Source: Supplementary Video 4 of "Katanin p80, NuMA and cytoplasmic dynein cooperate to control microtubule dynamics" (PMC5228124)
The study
P80 (KATNB1) is the non-catalytic subunit of the microtubule-severing enzyme katanin, and mutations in it cause human microlissencephaly. The authors use purified proteins, cultured cells, mouse embryonic brain and patient-derived cells to study what p80 and its patient mutant forms do with cytoplasmic dynein and NuMA.

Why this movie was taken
It is one of a set of cell-free gliding assays, with dynein alone, wild-type p80 or patient mutant forms. Porcine brain cytoplasmic dynein is adsorbed to the glass of a flow chamber, and Taxol-stabilised, TMR-labelled microtubules (white filaments) lie on it in 1 mM ATP at 37 °C. Here recombinant p80 carrying the patient missense mutation p.G33W (0.4 µM) was added; the methods say proteins were added after gliding was confirmed. It is not stated whether the addition falls within the movie. Only microtubules are labelled; dynein and p80 are not visible. Single panel, inverted fluorescence microscope, 100x objective. Scale bar 10 µm. Frame interval not given. The movie is identified by file number; no label in the frames confirms it.

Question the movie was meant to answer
How do microtubules on a dynein-coated surface behave in the presence of p80 p.G33W?

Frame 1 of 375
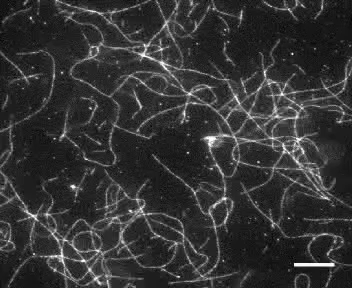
Surface-bound dynein is set up here to drive microtubules across glass. In solution with ATP, each motor would step toward a microtubule's minus end; anchored by adsorption, it instead pushes the filament along, so microtubules normally glide with the plus end leading. Taxol blocks most tubulin exchange, so changes in position or shape should mainly report motor forces and attachment rather than growth or shrinkage. The experiment asks how this transport behaves with p80 p.G33W present. Because p80 lacks katanin's catalytic subunit, severing is not expected; an effect would more likely come through dynein, the microtubules or the link between them.

The microtubules are now a dense network lying largely in the focal plane, consistent with surface attachment. Many are long, some well over 10 µm, and bend into hooks and loops only a few micrometres across. Microtubules are stiff enough that thermal motion alone rarely bends them so tightly, so these curves probably record dynein pushing filaments whose leading parts were held or deflected. Flow during loading could also contribute. Filaments cross extensively and converge at a few bright foci, which could be overlaps, bundles or aggregates. One frame cannot show whether they are gliding, or whether p.G33W has already acted.

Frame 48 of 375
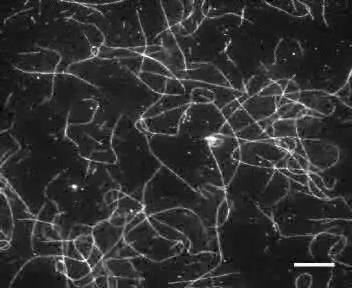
Dynein is moving microtubules in this interval, so at least part of the motor layer is active. A long filament in the middle of the network advances several micrometres roughly along its own axis. Its forward end reaches a neighbouring curved filament, while its rear withdraws from beside the loop below. Other filaments shift in different directions, which argues against bulk flow or stage drift.

Transport is uneven. The small ring, the bright central focus and several hooked or short filaments barely move while their neighbours are rearranged. Inactive dynein, surface defects or entanglement could hold these regions, and active motors pushing against such anchors would keep bending filaments. At the edge of the dense mesh, a broad arc comes into view, either pushed outward or settling into focus.

No clear severing is visible; gaps along crossing paths could be separate filaments parting. Whatever p.G33W does, if already present, it has not abolished gliding. Without the frame interval or a control, speed and any slowing remain unknown.

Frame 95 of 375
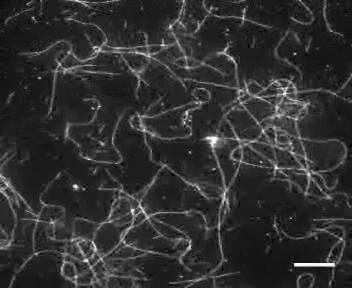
Dynein is still driving transport, and the layer now shows both free gliding and compression. Just above the bright focus, the long arc parts from the loop and its upper end slips along the filament's curved path, while the loop tightens from about 6 to 4 µm across. This fits two overlapping filaments sliding apart; mechanical breakage under motor load cannot be excluded, but the gap alone is not evidence of katanin-like severing. A straight filament of the mesh advances its upper tip about 6 µm, out of the mesh to the beaded filament above it.

Where the way is blocked, force goes into shape. The filament that slid through the middle of the field in the last interval stays smoothly curved at first, then ends as a sharp zigzag below the small coil its front had reached, probably as motors push it against a held tip. The broad arc at the mesh edge moves outward by about 2 µm, which favours pushing over refocusing.

The focus and several hooked filaments stay put, so heterogeneous anchoring persists. Gliding continues without visible wholesale detachment or arrest; whether p.G33W alters its speed is still unresolved.

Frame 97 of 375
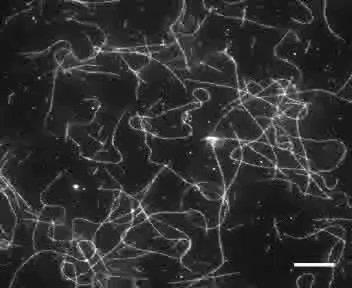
Dynein probably did not fire a sudden burst of activity here, even though many microtubules change course in one step. The frame before is almost unchanged, then the whole image sharpens at once, exactly as at frames 25, 49 and 73, so a regular video refresh is revealing gliding accumulated earlier. This step cannot be used to judge speed.

The refreshed network still fits ongoing transport with local holding. Right of the focus, the long arc's free upper end now lies about 4 µm further back, confirming that it has parted from the loop. A curved microtubule is now visible across the filament below and left of the central focus, and the curved filament above the scale bar now lies separate from a short upright segment. A faint loop near the top of the network is gone, leaving a short, straight piece; this could be a stale image clearing rather than severing or detachment.

The focus, mesh-edge arc and tightened loop hold their places, and the zigzag left of the focus persists, supporting durable anchoring. Any p.G33W effect remains unresolved.

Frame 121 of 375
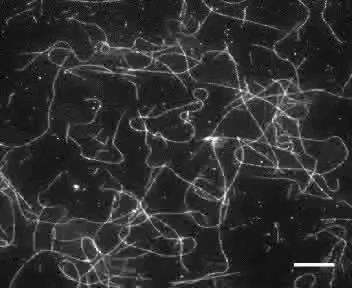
Dynein is now visibly carrying microtubules over long distances, so the motor layer is still working. A microtubule curves away from the upper tip of the long filament entering the mesh, while another front extends toward it from the straight filaments on the far side; together they close a gap of over 20 µm. The path fills from both ends, so probably two filaments met. At the far left, a filament's tip runs on by about 12 µm to the edge of the field. Elsewhere, a filament's rear end withdraws about 5 µm toward the loop above the scale bar, as expected when a whole polymer is pulled along. Taxol makes growth an unlikely explanation. The longest advances may include out-of-focus lengths settling onto the glass.

The loop above the focus and the focus itself hold their places, but the loop tightens a little further, to about 3.5 µm, so polymer is probably still being drawn through it. A bent strand beneath it rounds into a smooth bowed arc as its load relaxes, while the zigzag farther left persists, so that front probably stays held.

With p.G33W, gliding and local holding coexist, with no clear severing. Whether speed is altered still cannot be judged.

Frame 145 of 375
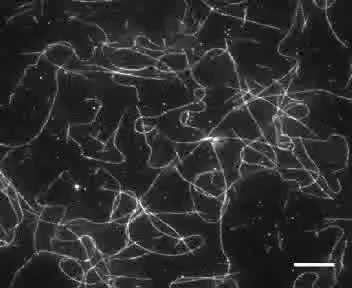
Dynein is feeding microtubules through crowded crossings, so contact between filaments has not blocked transport. One microtubule advances tip-first from the bowed arc below the tightened loop and reaches the corner of the zigzag filament beneath it. Another apparently emerges from the bright focus and approaches the same corner from the other side, finally forming a straight path into the lower network. The focus keeps its place, but it is probably a crossing or bundle that filaments can slide through, rather than the complete anchor I implied earlier. The compact ring at the left end of the upper bundle, in place since the start, is gone and only loose strands remain, so that hold was not permanent either.

In the lower loop, a free end retracts about 5 µm toward the bright crossing while the loop persists. This fits a trailing end being drawn along its filament's curved path; gradual Taxol-resistant shortening is less likely.

The zigzag filament and mesh-edge arc look newly interrupted, but the late image refresh and rerouting make severing unproven. Gliding clearly persists; any p.G33W effect on speed remains unresolved.

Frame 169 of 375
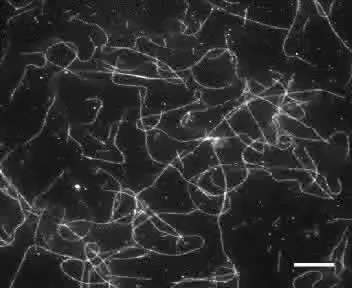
Dynein is remodelling even the parts of the network that looked fixed. The loop above the focus keeps tightening, from about 3 to 2 µm across, and only a narrow remnant is left. It shrinks steadily, so probably the filament is being drawn through its own loop. Breakage cannot be excluded: in kinesin gliding assays, Taxol-stabilised microtubules bent tightly while their tips are pinned do break without any severing enzyme [PMC9719553]. A microtubule whose tip lay against this loop glides past it, bending into a smooth arc roughly 10 µm wide beneath the upper loop.

Left of the bright focus, a microtubule lengthens its visible path by several micrometres until it reaches the loop there, consistent with filaments sliding through the focus, which stays put. Beside it, the zigzag filament relaxes into a smooth curve, as a stiff polymer would once its front is freed. The mesh-edge arc gives way to a tighter curve, so motors are rerouting filaments as well as pushing them outward.

At the far left, a long filament's upper end now lies about 7 µm back along its former path, as expected for a trailing end. Gliding persists with p.G33W; its speed remains unresolved.

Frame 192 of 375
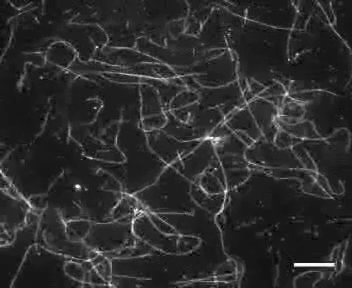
Dynein keeps moving microtubules along their lengths while some filaments coil and others uncoil. The filament descending beside the upper loop advances about 6 µm into the mesh and meets a straight filament there, crossing its neighbours without stopping. In the bundle left of that loop, one tip slides forward by a similar distance, parallel to the others.

Around the remnant of the tightened loop, a microtubule now forms a new loop about 7 µm wide, while at least part of the straight strand leading there from the left still crosses it. A snagged front end pushed by motors behind it could coil this way, so local holding may recur at this site. The compact ring in the right-hand mesh meanwhile opens into a broader curve, showing that coiling is reversible.

Below the focus, a horizontal filament becomes separated from the neighbouring curve. Its abrupt parting could be sliding, breakage or delayed image refresh, so it is not evidence of severing. The focus stays put, and gliding persists with p.G33W.

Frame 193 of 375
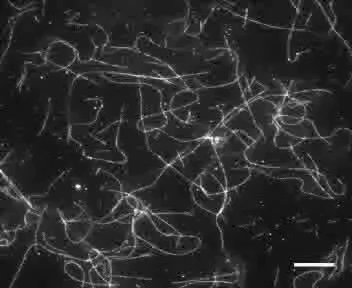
Dynein probably made no sudden jump here. As at frame 97, nearly the whole network changes and sharpens in one step, so a video refresh is probably revealing gliding that had already accumulated. Neither a speed nor an order of events can be read from it.

The updated network still fits motors steering filaments along curved tracks. A microtubule about 15 µm long now clearly turns from the left end of the upper bundle down to the hooked filament below, where only a faint trace lay before. In the right-hand mesh, a small loop is now an open, angular bend. The filament descending from the central focus now ends short of the lower loop, which has largely disappeared; outdated image content or sliding could explain this without severing.

The new loop around the tight loop's remnant is confirmed by the fresh image as a broad outer arc, with the straight strand from the left clearly crossing inside it. It is therefore probably a bent microtubule overlying a straight one rather than a closed ring. The focus stays put, and p.G33W's effect remains unresolved.

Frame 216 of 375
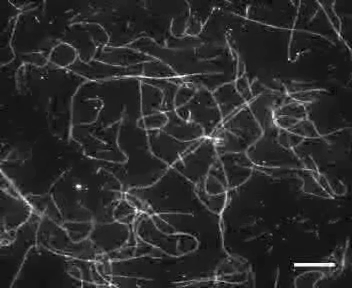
Dynein continues to carry microtubules along their lengths, and no general slowdown or detachment is apparent. The filament near the upper right edge advances its tip about 7 µm beyond its former end, bending as it goes. Right of the focus, a descending microtubule rounds the bend where it previously stopped, while the neighbouring curved filament withdraws or fades. Above the focus, a short stub lengthens upward and meets the long arc, although overlap hides whether one polymer or two now form that path.

In the upper bundle, loosely parallel filaments draw into a tighter cable whose right tip slides forward about 4 µm. Probably motors align filaments that collide at shallow angles; crosslinking by p80 or spare dynein heads is possible, but neither is labelled.

The ring left of this bundle tightens modestly, consistent with continued pushing around a curve. Below the focus, the descending filament again meets a loop, so my note that this loop had largely disappeared may have reflected poor image detail. p.G33W's effect on speed remains unresolved.

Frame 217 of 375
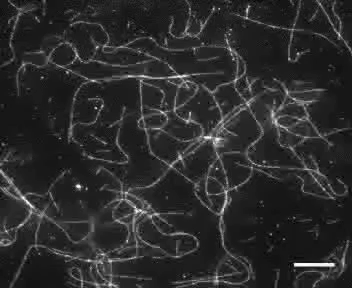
Dynein probably did not surge here: the whole network sharpens in one step, as at frames 97 and 193, so gliding that had already accumulated is probably being shown late. What the step offers is a better view of the filaments' paths, not their speed.

Above the upper bundle, a microtubule now runs roughly 15 µm across to the top of the filaments descending into the mesh, where only its near part was clear before. Beside them, a short fragment resolves into a continuous bowed arc that rejoins its neighbour below. At the bottom of the mesh, a faint curve becomes a clear hairpin, consistent with motors pushing a microtubule around a tight turn.

The focus stays put, and the strands leaving it now separate into two near-parallel filaments, supporting a crossing or loose bundle rather than a single anchor. At the lower left, the top of a closed loop is gone, leaving an open bend; uncoiling or outdated image content could explain this, so severing is not shown. p.G33W's effect remains unresolved.

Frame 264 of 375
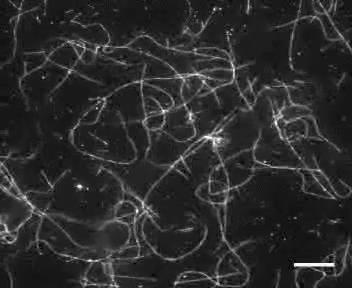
Dynein keeps pulling whole microtubules along their tracks, most clearly at their trailing ends. Near the upper right edge, a long filament's rear withdraws about 10 µm while its forward part bends into a new arch. Above the focus, a diagonal strand's free end draws back about 7 µm toward it, as strands beyond are rerouted straighter into the lower network. This supports filaments sliding through the focus, which stays put.

Bends also relax. The angular corner left of the mesh rounds into an arc, and the lower hairpin opens into a broad hook with a free end. Probably the held tips came loose or were steered by motors ahead, letting microtubule stiffness spread the curvature, while a compact ring forms inside the mesh.

The ring left of the upper bundle, whose tightening I noted earlier, has opened into crossing filaments. The bundle's right end splays into diverging strands, weakening the case for stable crosslinking. Gliding clearly continues; p.G33W's effect on speed remains unresolved.

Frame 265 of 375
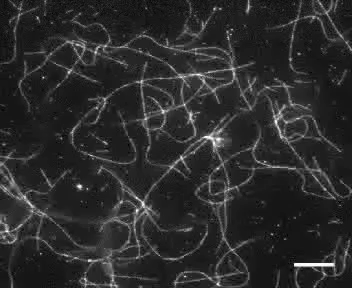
Dynein probably did not surge here. The network sharpens in one step, as at frames 97, 193 and 217, so gliding that had already accumulated is probably being shown late, and the step gives no speed.

The clearer paths do bear on severing. In the upper mesh, pieces that looked separate now form one straight microtubule that crosses the descending filament and ends beyond it. Near the lower left edge, a short upright segment joins an arc leading back into the network. Such gaps were therefore probably poor image detail rather than cuts, which further weakens any case for breakage.

Right of the focus, an apparent single turning filament resolves into a curved microtubule meeting a straight one that extends past it, consistent with motors steering filaments into alignment. The curved one's upper end now arcs back, and a small loop in the right-hand mesh is clearer, so tight bending persists. The focus stays put; p.G33W's effect on speed remains unresolved.

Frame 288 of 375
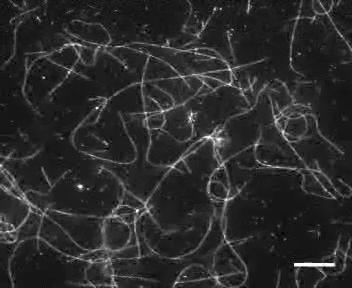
Dynein is still transporting microtubules, and here their own motion tightens some into coils. Below the focus, a wide outer turn about 8 µm across gradually draws in around the inner turn, leaving a compact ring of roughly 6 µm, while the path leading in from the right opens to a free end. Probably motors pull the rest of the filament through the loop, closing it like a noose; overlap hides whether one polymer makes both turns. The loop in the right-hand mesh also becomes rounder, and near the upper right edge a filament's end withdraws about 6 µm as a ring appears ahead.

Other microtubules run freely. The straight one in the upper mesh advances its tip about 3 µm, supporting my reading of it as a single filament, and the lower arc's end moves 4–5 µm toward the coil.

The focus stays put. Gliding and coiling coexist with p.G33W, without clear severing; any effect on speed remains unresolved.

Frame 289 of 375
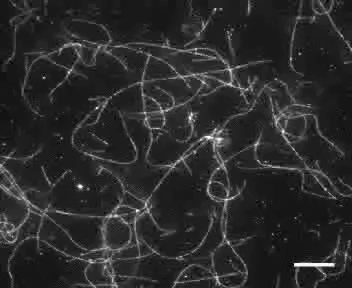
Dynein probably did not surge here. The whole network sharpens in one step, as at frames 97, 193, 217 and 265, so gliding that had already accumulated is probably being shown late, and the step gives no speed.

The coil below the focus holds its shape, and its outer turn now clearly continues into a smoothly upcurved free end, supporting a real, motor-bent coil. In the upper mesh, a short curved piece now joins the descending filament, closing a teardrop-shaped loop. Below the focus, two apparent fragments become one hooked microtubule, again favouring poor image detail over cuts.

The strand linking that teardrop to the small bright aggregate is largely gone, leaving a hook beside the aggregate; withdrawal or outdated image content could explain this. The right-hand loop keeps most of its outline in the fresh image, at about 5–6 µm across, so its tight bending is real. The focus stays put; p.G33W's effect on speed remains unresolved.

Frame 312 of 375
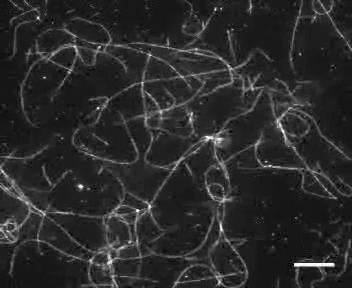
Dynein is still pushing microtubules forward, and a held tip now shows what that force does. In the upper mesh, the straight filament crossing the descending one buckles into a hump while its tip stays in place. Its path beyond the crossing lengthens by roughly 3–4 µm, so motors behind are probably feeding polymer toward a stuck front end.

Below the focus, the coil's upcurved free end draws in by about 4–5 µm as the coil narrows. This fits a trailing end being pulled along the coiled path and supports the noose-like winding I proposed. The lower arc's end meanwhile advances until it runs alongside the descending filament, another shallow meeting that brings microtubules into alignment.

The right-hand loop stays rounded. The teardrop opens as its lower strand again reaches the hook beside the small aggregate. Buckling, coiling and gliding persist with p.G33W, without clear severing; its effect on speed remains unresolved.

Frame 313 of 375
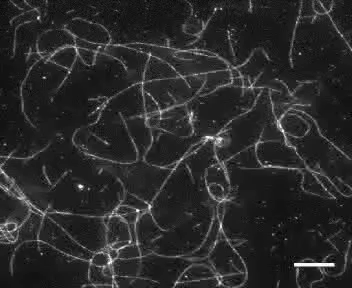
Dynein probably did not surge here: as at earlier one-step refreshes, the whole network sharpens at once, so accumulated gliding is being shown late and the step gives no speed.

The clearer paths support motor-driven buckling. In the upper mesh, the straight microtubule's hump is now a distinct arch with its tip still in place, as expected if motors feed polymer toward a held end. Beside it, the upper bundle's curve continues through the crossing to a free end below, and a tight hairpin appears within the bundle.

Right of the focus, the diagonal strand now continues several micrometres past the bent filament where it seemed to stop, so the two probably cross rather than one blocking the other. Below the focus, the coil's inner ring persists, but the top of its outer turn is broken or faint, making the noose-like winding I proposed less certain. The focus stays put; p.G33W's effect on speed remains unresolved.

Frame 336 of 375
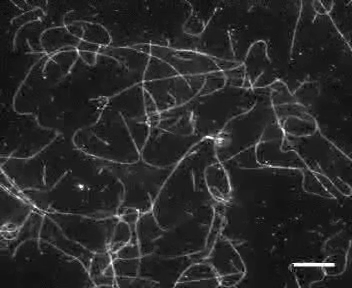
Dynein is still pushing microtubules against places where they are held, and the buckles deepen. In the upper mesh, the arch rises about 2 µm and narrows while its tip stays in place, so motors behind are probably still feeding polymer forward. At the left edge, the long arc's tip advances roughly 6 µm to the end of a neighbouring filament; behind it, the smooth curve bulges outward and then folds sharply, as expected if motors keep driving a microtubule whose front has slowed or caught.

Coils come undone as well. Below the focus, the inner ring disappears and leaves one wide oval, so my noose-like winding was at best a passing phase. The small ring at the bottom of the mesh also opens. Above the focus, a strand's free end draws back about 3 µm, consistent with a trailing end gliding away.

Taxol-stabilised filaments are being bent and released without clear severing; p.G33W's effect on speed remains unresolved.

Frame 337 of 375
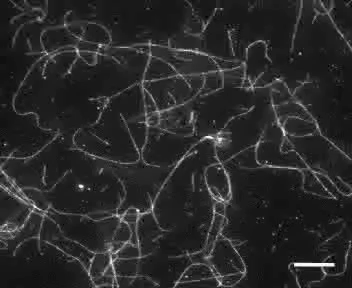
Dynein probably did not surge here: as at earlier one-step refreshes, the whole network sharpens at once, so accumulated gliding is being shown late and the step gives no speed.

The clearer paths fit motors steering whole filaments. In the right-hand mesh, a microtubule now runs straight from the peak above the loop down its outer side, where a kinked end and a separate curve lay before. Below the focus, the wide oval persists, supporting the uncoiling I described, and the blurred strands beneath it resolve into two near-parallel filaments with a third crossing between them.

The strand that curved from the V-shaped crossing to the long diagonal now has a free end short of it, and the ring at the upper right edge has lost its closed outline. Withdrawal or outdated image content could explain both, so severing is not shown. The upper-mesh arch and left-edge fold hold, as expected under sustained motor load. p.G33W's effect on speed remains unresolved.

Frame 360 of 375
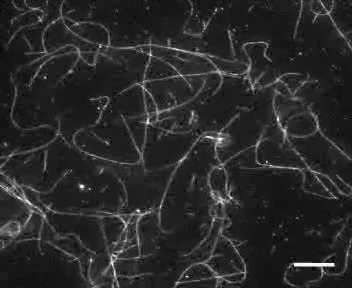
Dynein is still drawing microtubules forward from behind while stalled fronts bend. In the upper mesh, the straight microtubule's rear withdraws about 4 µm from the hooked filament to its left, while the arch ahead turns boxy and its tip stays put. If these are one polymer, motors are feeding it toward a held end. Above the focus, a strand's free end also draws back about 4 µm, continuing its earlier retreat.

Bending is still both released and renewed. The left-edge fold rounds into a smooth bow, so it was not durable, and the hooked end of the descending filament swings straight, as a stiff polymer would once freed. Meanwhile the right-hand loop becomes nearly circular, the oval below the focus narrows by about 2 µm, and a new loop forms beside the scale bar.

The upper-right ring is closed again, so its loss of outline at frame 337 was probably poor image detail. Gliding persists without clear severing; p.G33W's effect on speed remains unresolved.

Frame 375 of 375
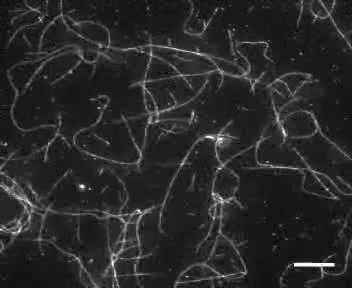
Dynein is still moving microtubules as the movie ends, and several ends slide around the bright focus. The long diagonal microtubule's lower hooked end draws in by about 1–2 µm while a straight tip emerges by about 2 µm beyond the focus, as expected if one polymer slides through it, though overlap leaves its identity unproven. The strand above the focus draws back toward it by another 2–3 µm. The straight upper-mesh microtubule's rear withdraws about another 2.5 µm, and the arch ahead, with its tip still held, leans toward the neighbouring filament, so motors probably keep loading that stalled front.

Elsewhere, one side of the oval below the focus bows outward by about 2.5 µm, so the narrowing I described at frame 360 was not lasting tightening. At the lower left edge, the coil opens into a broad bow, and the long arc above it bulges and bends again. The vanished strand near the V-shaped crossing could be stale image content.

With p.G33W, gliding, buckling and release persist to the end, without clear severing or wholesale detachment. Absolute speed needs the frame interval, but the network is still being redrawn at the pace seen throughout this movie, so no late slowing is apparent.

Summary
Dynein fixed to the glass steps against the microtubules lying on it and pushes them lengthwise, while Taxol limits growth and shrinkage. The frame interval is not given, so times are frame numbers. At frame 1 the microtubules form a dense, bent, crossing network. By frame 48 they glide in different directions, which simple flow or drift cannot produce; the whole field, held specks included, does drift slowly by about 2 µm over the movie. Through frames 121–169 microtubules travel many micrometres and pass through crowded crossings. The compact ring present at the start is gone by frame 145, and a loop above the focus tightens from about 6 to 2 µm before only a remnant is left. Between frames 192 and 288 filaments align into a loose cable that later splays, and coils form and open. From frame 312 to 375 a microtubule in the upper mesh buckles, its rear still moving forward while its tip stays held; elsewhere, folds and coils relax. The one-step refreshes come every 24 frames (25, 49, 73 and so on to 361) and also occur in the other gliding movies, so they come from video compression, not bursts of motor activity.

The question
With p80 p.G33W, dynein-driven gliding continues unabated. In every 24 frames about 20% of the filament path is newly covered, steadily through the movie. The dynein-only movie gives the same 20%, while the wild-type p80 movie gives under 1%, its bent filaments practically frozen. The p.S535L and p.L540R movies give about 6% and 11%. This agrees with the authors' legends: p.G33W leaves gliding unaffected, wild-type p80 stops it, and the other two mutants inhibit it. The comparison assumes equal frame intervals, which are not stated, so absolute speed and a modest change remain open. No change in pace marks an addition within the movie. I saw no arrest, wholesale detachment or clear severing, although compression would hide brief breaks.

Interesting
First, p.G33W fails to stop dynein where wild-type p80 does. By the authors' legend, removing residues 1–56, which include glycine 33, also spares gliding, whereas mutants at residues 535 and 540 still inhibit it. Probably p80 needs its N-terminal region to restrain dynein; a misfolded or inactive p.G33W protein would look the same. The Δ1-56 movie redraws only about 7% of its filament path per 24 frames, so matched frame intervals are needed. Binding assays, folding checks and a dose series would separate these.

Second, some filaments hardly move while neighbours travel far, including a short one inside the curve left of the focus from frame 1 to 375. About 18% of the path seen at frame 25 stays occupied to frame 289, against 17% with dynein alone and 94% with wild-type p80. Holding, hooks and loops also occur with dynein alone, so p.G33W need not cause them; inactive motors or surface defects are likelier. Overlap may count replaced filaments as held. Removing inactive dynein would test this.

Third, strands seem to slide through the bright focus while it stays fixed to the glass (frames 145, 264 and 375). It may be a permissive crossing or an aggregate. Confidence is moderate because filaments overlap; sparsely labelled or polarity-marked microtubules would resolve it.

Fourth, the right-hand mesh loses about half its filament signal between frames 25 and 361, while the rest of the field loses about a quarter. Bleaching should affect both alike, so filaments probably disperse from the mesh, although local refocusing could contribute.

